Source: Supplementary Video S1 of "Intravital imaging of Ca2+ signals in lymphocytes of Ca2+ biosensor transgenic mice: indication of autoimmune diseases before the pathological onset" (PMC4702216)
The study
The authors made transgenic mice carrying the genetically encoded FRET calcium indicator yellow cameleon 3.60 (YC3.60), switched on by Cre recombinase, in order to image calcium signals in immune cells in culture and in living animals.

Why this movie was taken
It is part of the basic testing of the sensor in cells taken from the mice. Spleen cells in culture were imaged by confocal microscopy (excitation 458 nm). Ionomycin, a calcium ionophore, was added to 5 µmol/L about 50 s after the start. The main text says the cells come from a mouse expressing YC3.60 ubiquitously (CAG-Cre); the video caption says CD19-Cre, in which only B cells express it, so the genotype is uncertain. Single panel; colour shows the YFP/CFP ratio, which rises with calcium. No colour key is printed; in the usual rainbow scale blue is low and red is high. 64 frames, about 2 s apart, clock (min:s) from 00 to 02:06. Scale bar 25 µm.

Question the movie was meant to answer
Does the YC3.60 ratio in these spleen cells change during ionomycin treatment, and if so, when and in which cells?

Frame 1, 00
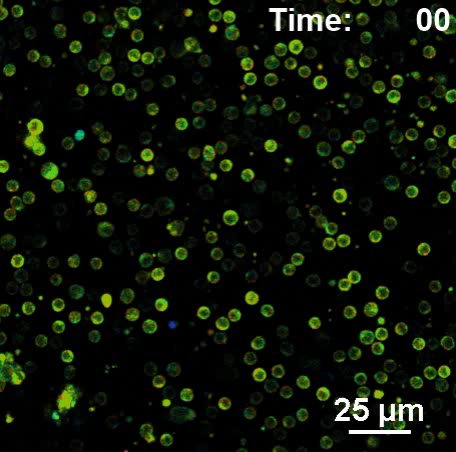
These are spleen cells, mostly resting lymphocytes about 5 µm across, each carrying YC3.60 in its cytosol. The sensor links a CFP donor to a YFP acceptor through calmodulin and its M13 target peptide. Calcium binding folds calmodulin around M13, FRET increases and the YFP/CFP ratio rises. Resting lymphocytes generally hold cytosolic calcium near 100 nM, against millimolar levels outside, by pumping it out and into the ER. Ionomycin will test the sensor without any receptor: it carries calcium across membranes, and emptying the ER can also open store-operated channels.

Before the drug, most cells share a middling ratio, consistent with quiet cytosol, though without a calibrated scale it gives no concentration. Many appear as rings because a large nucleus, which the sensor largely fails to enter, leaves only a thin cytoplasmic rim. Brightness varies between cells, probably from expression level and focal depth, and the speckled ratios in dim cells are likely noise. A few bodies have a distinctly low ratio, and some small or clumped ones are filled evenly; these may be damaged cells or debris, so they make poor baselines. Non-expressing cells would be invisible, so this field cannot settle whether only B cells carry the sensor.

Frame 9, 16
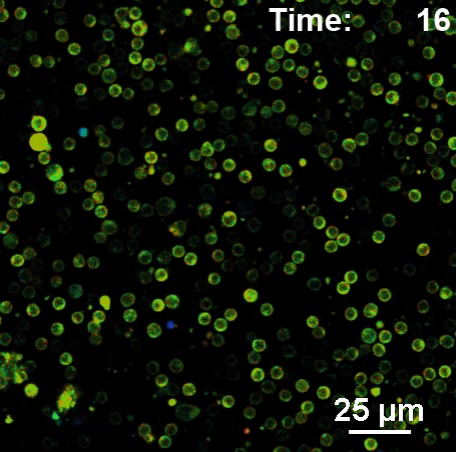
The lymphocytes are still holding their cytosolic calcium at rest. Ionomycin is not due until about 50 s, and most cells keep the same middling ratio, with no shared rise and no clear calcium spike that outlasts the flicker. This gives a steady baseline. The low-ratio bodies also stay low, so theirs is a lasting difference rather than a passing dip.

The exception is one cell in the small cluster at the left. Within about 8 s a smaller bright body becomes a smooth, evenly filled disc about 7.5 µm across, then holds that form, while its neighbours keep their rims. A large, sensor-rich cell may simply be settling into the focal plane, or a dying cell may be swelling as its nuclear barrier fails. The flat fill cannot decide, because a signal this bright probably clips and would hide a dimmer nucleus. Its slightly raised ratio is shared by other very bright bodies, so this is not evidence of a calcium surge.

Elsewhere, loosely held cells shift by a few micrometres and others come into focus, probably by settling, so new rings are arrivals rather than newly activated cells.

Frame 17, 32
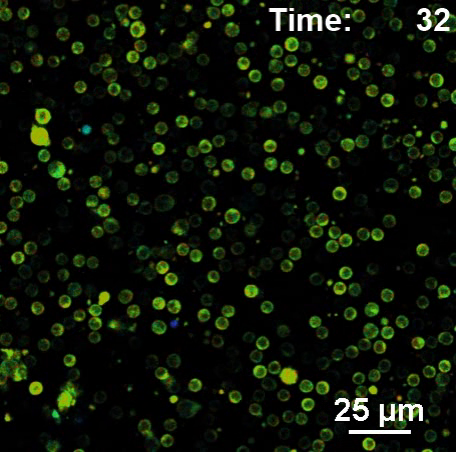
The lymphocytes are still at rest, as expected about 18 s before ionomycin. Most keep their cytoplasmic rims and middling YC3.60 ratio with no shared rise, and the low-ratio bodies stay low. The sensor readout is therefore stable while cells drift by a few micrometres, so a later synchronous rise could not be put down to drift.

One new body enters the lower centre beside two ringed cells. It is barely visible at 18 s, clear by 22 s, and about 7 µm across, evenly filled and rough-edged by 32 s. It probably settled into the focal plane: a calcium rise would shift an existing cell's ratio, whereas this space held no visible cell and the ratio stays near its neighbours' or slightly above. Its size and filled profile could mean a larger leukocyte or a damaged cell.

The filled cell at the left has become less round but still holds its sensor. If it is dying, its plasma membrane has probably not yet opened enough to release the protein.

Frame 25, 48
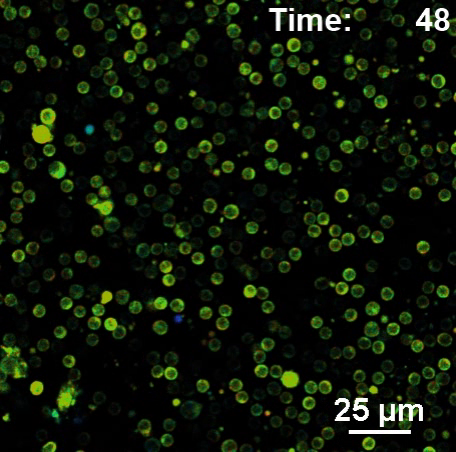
The lymphocytes remain at rest right up to the planned ionomycin addition. Most keep cytoplasmic rims at the same middling YC3.60 ratio, and the low-ratio bodies stay low. This completes nearly 50 s of steady baseline, with no sign yet that the ionophore has reached the cells.

The changes are local and mostly in shape. In the lower left, a blurred smear sharpens by about 42 s into a compact, nearly filled cell, and another near the bottom resolves into a ring, both probably as cells settle into focus. In a small group at the left, a cell that was already there as a ring looks brighter and more filled by 36–38 s as a small bright body settles against its side, perhaps a fragment of a damaged cell. A few other ringed cells look more filled, which could be a section grazing the cytoplasm above or below the nucleus. None shows a clear lasting ratio rise.

The large body in the lower centre becomes rounder and smoother without fading, so it is probably an intact or swelling cell rather than a loose clump. The filled cell at the left also retains its sensor.

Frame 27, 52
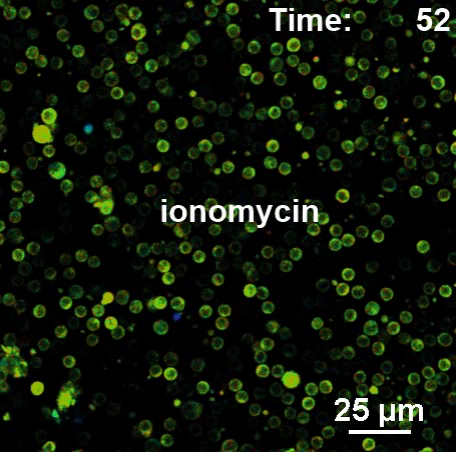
The lymphocytes have not yet responded to ionomycin, although the addition is marked from clock 50. Two seconds later their cytoplasmic rims keep the same middling YC3.60 ratio, with no shared rise, no leading patch of responding cells, and the low-ratio bodies still low.

The sensor is unlikely to cause this lag, since YC3.60 generally follows calcium within about a second. More probably, little drug has reached the cells: ionomycin must mix through the medium, because diffusion alone would take many minutes per millimetre, then enter membranes and carry calcium across. The first calcium to leak in would also be bound by cytosolic buffers and pumped out or into the ER, delaying a visible rise. The label may also mark pipetting rather than arrival.

Cells move by only about a micrometre, in differing directions, so no strong flow has swept this plane. The two large filled cells retain their sensor, giving no sign of drug-induced lysis.

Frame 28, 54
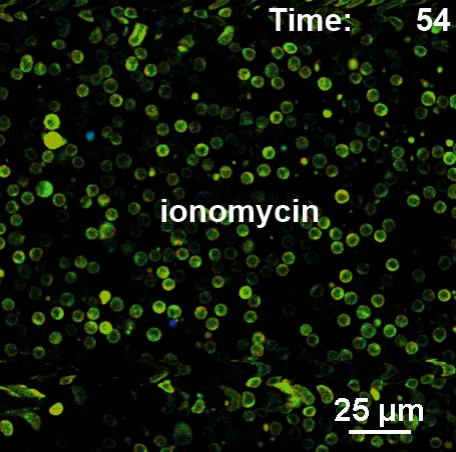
The lymphocytes are now being pushed about by moving medium, most likely as ionomycin is pipetted in, but their cytosolic calcium has not visibly risen. Cells in two bands, near the top and bottom of the field, look stretched and slanted, while those between stay round. The confocal scans line by line, so this probably records two brief surges within one scan rather than cells changing shape.

The flow also pulls loose contacts apart. In the small group at the left, the bright material stuck to one cell is gone, that cell is probably one of the plain rings left behind, and the members separate; many cells shift by several micrometres. Despite this, the rims keep the same middling YC3.60 ratio and the low-ratio bodies stay low, so mechanical disturbance alone does not raise the readout here.

The drug may only be arriving now. From here, cells must be matched cautiously, since some have been displaced or replaced.

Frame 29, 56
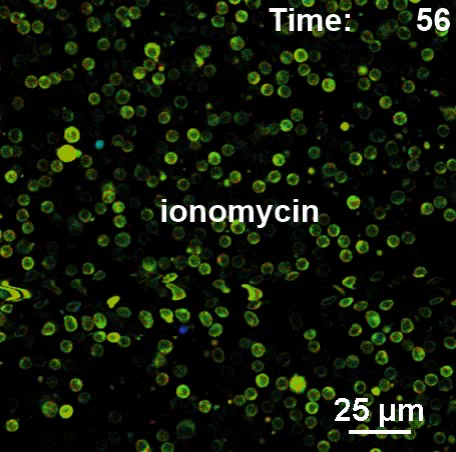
The lymphocytes are still being carried by moving medium, and their cytosolic calcium has not visibly risen. Most shift several micrometres the same way, roughly rightward and downward, so a common current is moving them rather than each cell crawling. Cells that looked stretched at the top and bottom are round again, and a new slanted band crosses the lower half. This supports the scan-distortion reading: the membranes were not deformed, and another brief surge struck while those lines were being recorded.

The current also rearranges loose neighbours. A large filled cell at the left leaves the plane, while the bright, nearly filled cell nearby travels with its ringed companion and keeps its sensor.

Rims that can be matched keep their middling YC3.60 ratio. Of the two low-ratio bodies, one reads slightly higher and the other stays low, too little to call a response. Ionomycin has probably not yet loaded the cells with enough calcium to outpace buffering and pumping, even though the medium around them is clearly stirring.

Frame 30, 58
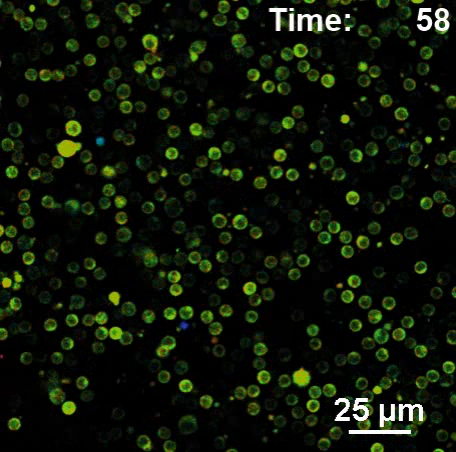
The medium is settling and the lymphocytes have still not mounted a shared calcium rise, about 8 s after the marked addition. The cells that looked slanted and stretched across the lower half are round and rimmed again within 2 s, confirming that the scan, not the membranes, was distorted. Most cells now shift together by nearly 2 µm, partly reversing the last downward movement, as if the fluid or dish were recoiling after pipetting.

Their rims keep the middling YC3.60 ratio, so either little ionomycin has entered them or buffers and pumps are still holding calcium down. The two largest filled cells, at the left and lower centre, stay within the range they showed before the flow, so neither gives evidence of early loading. Below the left pair a large blurred cell comes into view, possibly the one that left the plane 2 s ago. The low-ratio body that had edged upward reads lower again, so that change was probably noise.

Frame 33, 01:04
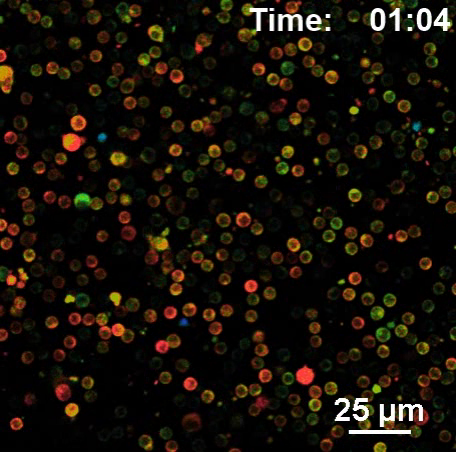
The lymphocytes are now loading with calcium. The first rises appear at about 1:00 in roughly a quarter of the matched cells, mainly toward the lower left and in the large filled cell at lower centre. By 1:02 about four in five have begun, and by 1:04 nearly all have a higher YC3.60 ratio. They keep their shape and shift only slightly, so drift cannot explain it. Ionomycin is probably releasing calcium from the ER, and carrying it in from the medium if calcium is present there, faster than pumps can clear it.

Cells toward the right and top lag those at the lower left by 2–3 s, suggesting uneven drug arrival, but neighbours also differ, so uptake or calcium clearance probably varies too. In the filled cell of the left pair, the bleb and one side rise while the other side keeps a middling ratio behind a sharp border. That is more likely detector clipping than local entry, since free calcium would probably spread across so small a cell within about a second.

The low-ratio bodies do not respond, so they probably lack working sensor. One large cell nearby also stays near baseline.

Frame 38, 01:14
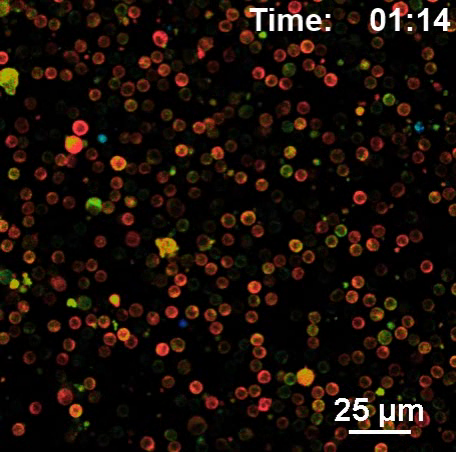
The lymphocytes complete their calcium rise and briefly hold it. The lagging cells toward the right and near the top catch up by about 1:08, so most of their delay was in timing rather than in ability to respond. From 1:08 to 1:12 most rims keep a high YC3.60 ratio, and by 1:14 it is only just slipping. Calcium delivery by ionomycin probably matches the pumps for these few seconds, although the sensor approaches saturation at micromolar calcium and could flatten a taller peak.

Some large filled bodies differ. The lower-centre one stays high until 1:08, then drops and is clearly lower by 1:14, though still bright. A large cell that came in at the left edge by 1:02 rises only partly, then falls, and the irregular central body rises briefly before falling. The filled cell of the left pair stays high. The fallers retain sensor, so gross leakage is unlikely; early clearance or a damaged sensor could lower FRET, and detector clipping makes the ratio of such bright cells unreliable.

Only a few ringed cells, about three of some 130 matched, remain near baseline, suggesting poor drug loading or strong clearance. The low-ratio bodies still do not respond.

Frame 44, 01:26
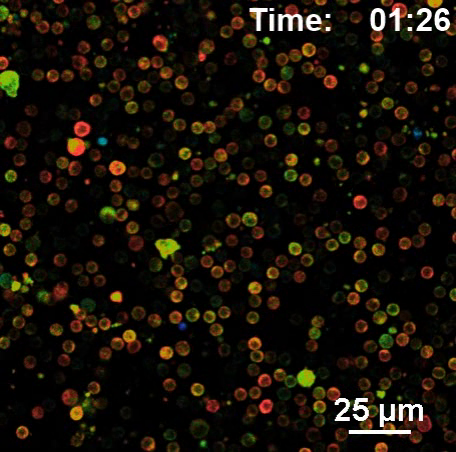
The lymphocytes are now gradually bringing down their calcium. Most matched rims lose some YC3.60 ratio between 1:14 and 1:26 but stay well above baseline.

The rise took only a few seconds per cell, whereas this fall is slower and spread across the field. It probably reflects the end of ER release as stores empty, with plasma-membrane pumps, which calcium-calmodulin relieves of autoinhibition [PMC6255812], now exceeding any continuing leak. A fall while ionophore is still present would be easiest to explain if the medium held little calcium; the same group has imaged spleen cells in PBS [PMC5159486], but the medium here is not stated. Bleaching of YFP is a weaker explanation because 50 s of imaging lowered the baseline only very slightly, but acidification could contribute by dimming YFP.

Decline is uneven: some ringed cells and the bright pair at the left stay high, while neighbours fall. The large lower-centre cell is already back near its pre-ionomycin ratio, and the irregular central body and the large cell at the left edge fall further; all remain bright, again arguing against gross sensor leakage. The low-ratio bodies still do not respond.

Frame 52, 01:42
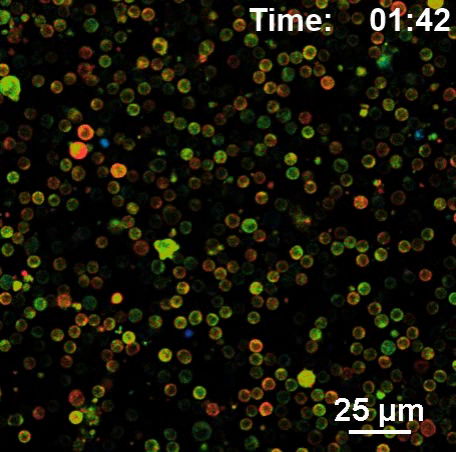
The lymphocytes continue to lower their calcium, and many rims move back toward the middling YC3.60 ratio they had before ionomycin. The fall is gradual, with no second wave. Pumps are probably still outpacing the remaining leak, helped by emptied stores, though sensor or pH changes cannot be excluded. Recovery remains uneven: the bright pair at the left, a nearby ringed cell and scattered others stay high, while neighbours in the same medium fall. This points to differences in clearance, drug loading or membrane integrity between cells.

The large lower-centre cell stays near its pre-ionomycin ratio, so it has little left to lose, while the irregular central body becomes more lobed but retains sensor. Very bright cells need caution: the small bright cell at lower left has a lower-ratio centre inside a high-ratio edge, so YFP detector saturation may understate calcium where signal is strongest. The low-ratio body beside the bright pair falls lower still, the opposite of a calcium response; its YFP may be failing faster than its CFP. Right of centre, a faint ragged patch comes into view at about 1:42.

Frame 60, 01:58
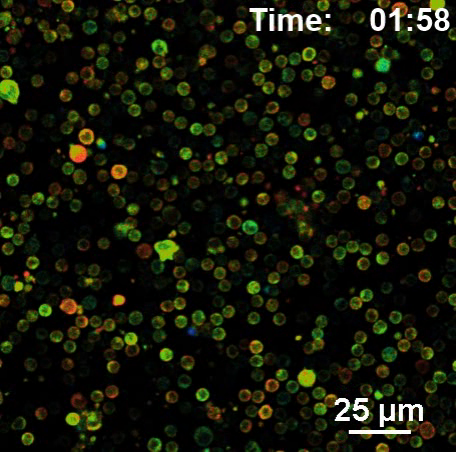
The lymphocytes are still lowering their calcium, now slowly. Many rims that were intermediate at 1:42 drift toward the middling pre-ionomycin YC3.60 ratio, with no second wave. One ringed cell near the top falls clearly, and a large one near the centre, already low, falls a little further. This fits pumps gradually outpacing any persistent ionophore leak, although acidification or slow loss of YFP signal could add to it.

Even the slow recoverers begin to follow: the ringed member of the bright pair at the left falls, while its filled companion and the nearby ringed cell ease only slightly. Their calcium clearance therefore seems delayed rather than absent. Scattered rims remain raised, so recovery is incomplete.

The large lower-centre cell stays near its pre-drug ratio and keeps its sensor. A small body with a higher ratio drifts against the low-ratio body beside the bright pair from about 1:46 and partly covers it by 1:58, so the mixed ratio there is not a late response. Right of centre, the ragged patch of mixed ratios spreads, probably cell fragments or a damaged cell drifting into focus. A filled, lower-ratio body near the top right also sharpens; neither is good evidence of a new calcium response.

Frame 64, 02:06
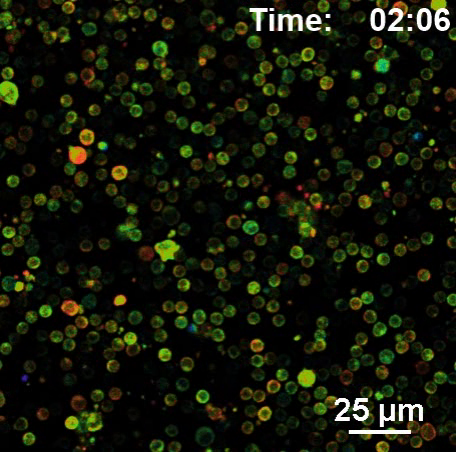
The lymphocytes are still finishing their recovery. About half of the matched rims are back within the spread of YC3.60 ratios seen before ionomycin; most of the rest sit a little above it, and roughly one in ten stays clearly raised. The slow recoverers keep easing, including the ringed member of the bright pair and the ringed cell below it. The pair's filled cell stays highest, so it may clear calcium poorly, although clipping clouds its ratio. The shared fall has nearly levelled off with no second wave, which suggests that pumping now nearly balances any remaining leak, although sensor or pH drift could contribute.

The ragged patch right of centre grows denser and brighter without a uniform ratio, again fitting fragments or a damaged cell coming into focus. Fragments also gather beside the low-ratio body at lower left of centre and blend with its signal. A small low-ratio body at lower left, first clear at 2:04, is probably another arrival.

Overall, nearly all matched cells respond, beginning about 10 s after the marked addition, peaking near 1:08–1:12 and then largely recovering; a few ringed cells and the low-ratio bodies do not. The movie cannot separate ER release from entry, or identify which cells are B cells.

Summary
Resting spleen lymphocytes keep cytosolic calcium low by pumping it out and into the ER. YC3.60 reports cytosolic calcium because calcium-bound calmodulin folds around M13 and raises FRET. From 00 to 48, most cells held a steady, middling ratio in a thin rim around a sensor-poor nucleus. Ionomycin addition was marked at about 50 s. Flow displaced cells at 54–58, but their ratio did not clearly change, so movement alone did not raise the readout. The first clear rises came at about 1:00, earliest toward the lower left, and nearly all matched cells had begun to respond by 1:04. The ratio peaked at 1:08–1:12, probably as ER release and any ionophore-driven entry outran the pumps. It was already falling at 1:26. By 2:06 about half of the matched rims were back within the baseline range, most others were slightly above it, and roughly one in ten stayed clearly raised. Probably the stores emptied and plasma-membrane pumps overtook the remaining leak, more easily if the medium held little calcium; the same group has imaged spleen cells in PBS [PMC5159486], but the medium here is not stated. pH or sensor drift could contribute. No second wave followed.

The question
Yes: the YC3.60 ratio rises in nearly all matched cells (about 126 of 133) during ionomycin treatment, starting about 10 s after the marked addition, and then largely recovers. Frames 00–48 show the baseline, 58 the stirred but still unresponsive cells, 1:04–1:12 the rise and peak, and 1:26 and 2:06 the decline. A few ringed cells and the low-ratio bodies do not clearly respond. The movie answers whether and when clearly, but which cells only partly: nothing identifies B cells, non-expressing cells are invisible, and flow replaced some cells. Without a vehicle control or calibration, it cannot give concentrations or prove that ionomycin alone caused the rise.

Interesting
1. Calcium recovery differs between neighbours: the ringed member of the bright pair at the left and the ringed cell below it are still raised at 2:06 while most rims have fallen. This could reflect pump capacity, drug loading or membrane damage. I am confident of the difference, not the cause. Track immobilised cells with subset markers and a viability dye, with and without pump inhibition, in calcium-containing and calcium-free medium.

2. About three ringed cells stay near baseline at the peak (1:08–1:14). They may load poorly, clear calcium strongly or carry faulty sensor. Confidence is moderate: these could be followed through the peak, but the number is small. Add a higher ionomycin dose in high calcium, then a chelator, to find each cell's sensor range.

3. Large, evenly filled cells behave differently: the lower-centre one rises, starts dropping at 1:10 and is back near its pre-drug ratio by 1:26, well ahead of the rims, while the filled cell of the left pair stays high. Cells dying with intact plasma membranes could do the former, but confidence is low, since very bright cells probably clip; the left cell keeps a sharp-edged, middling patch on one side from the rise to the end. Repeat at lower gain, recording raw CFP and YFP, with annexin V and a membrane-impermeant DNA dye.

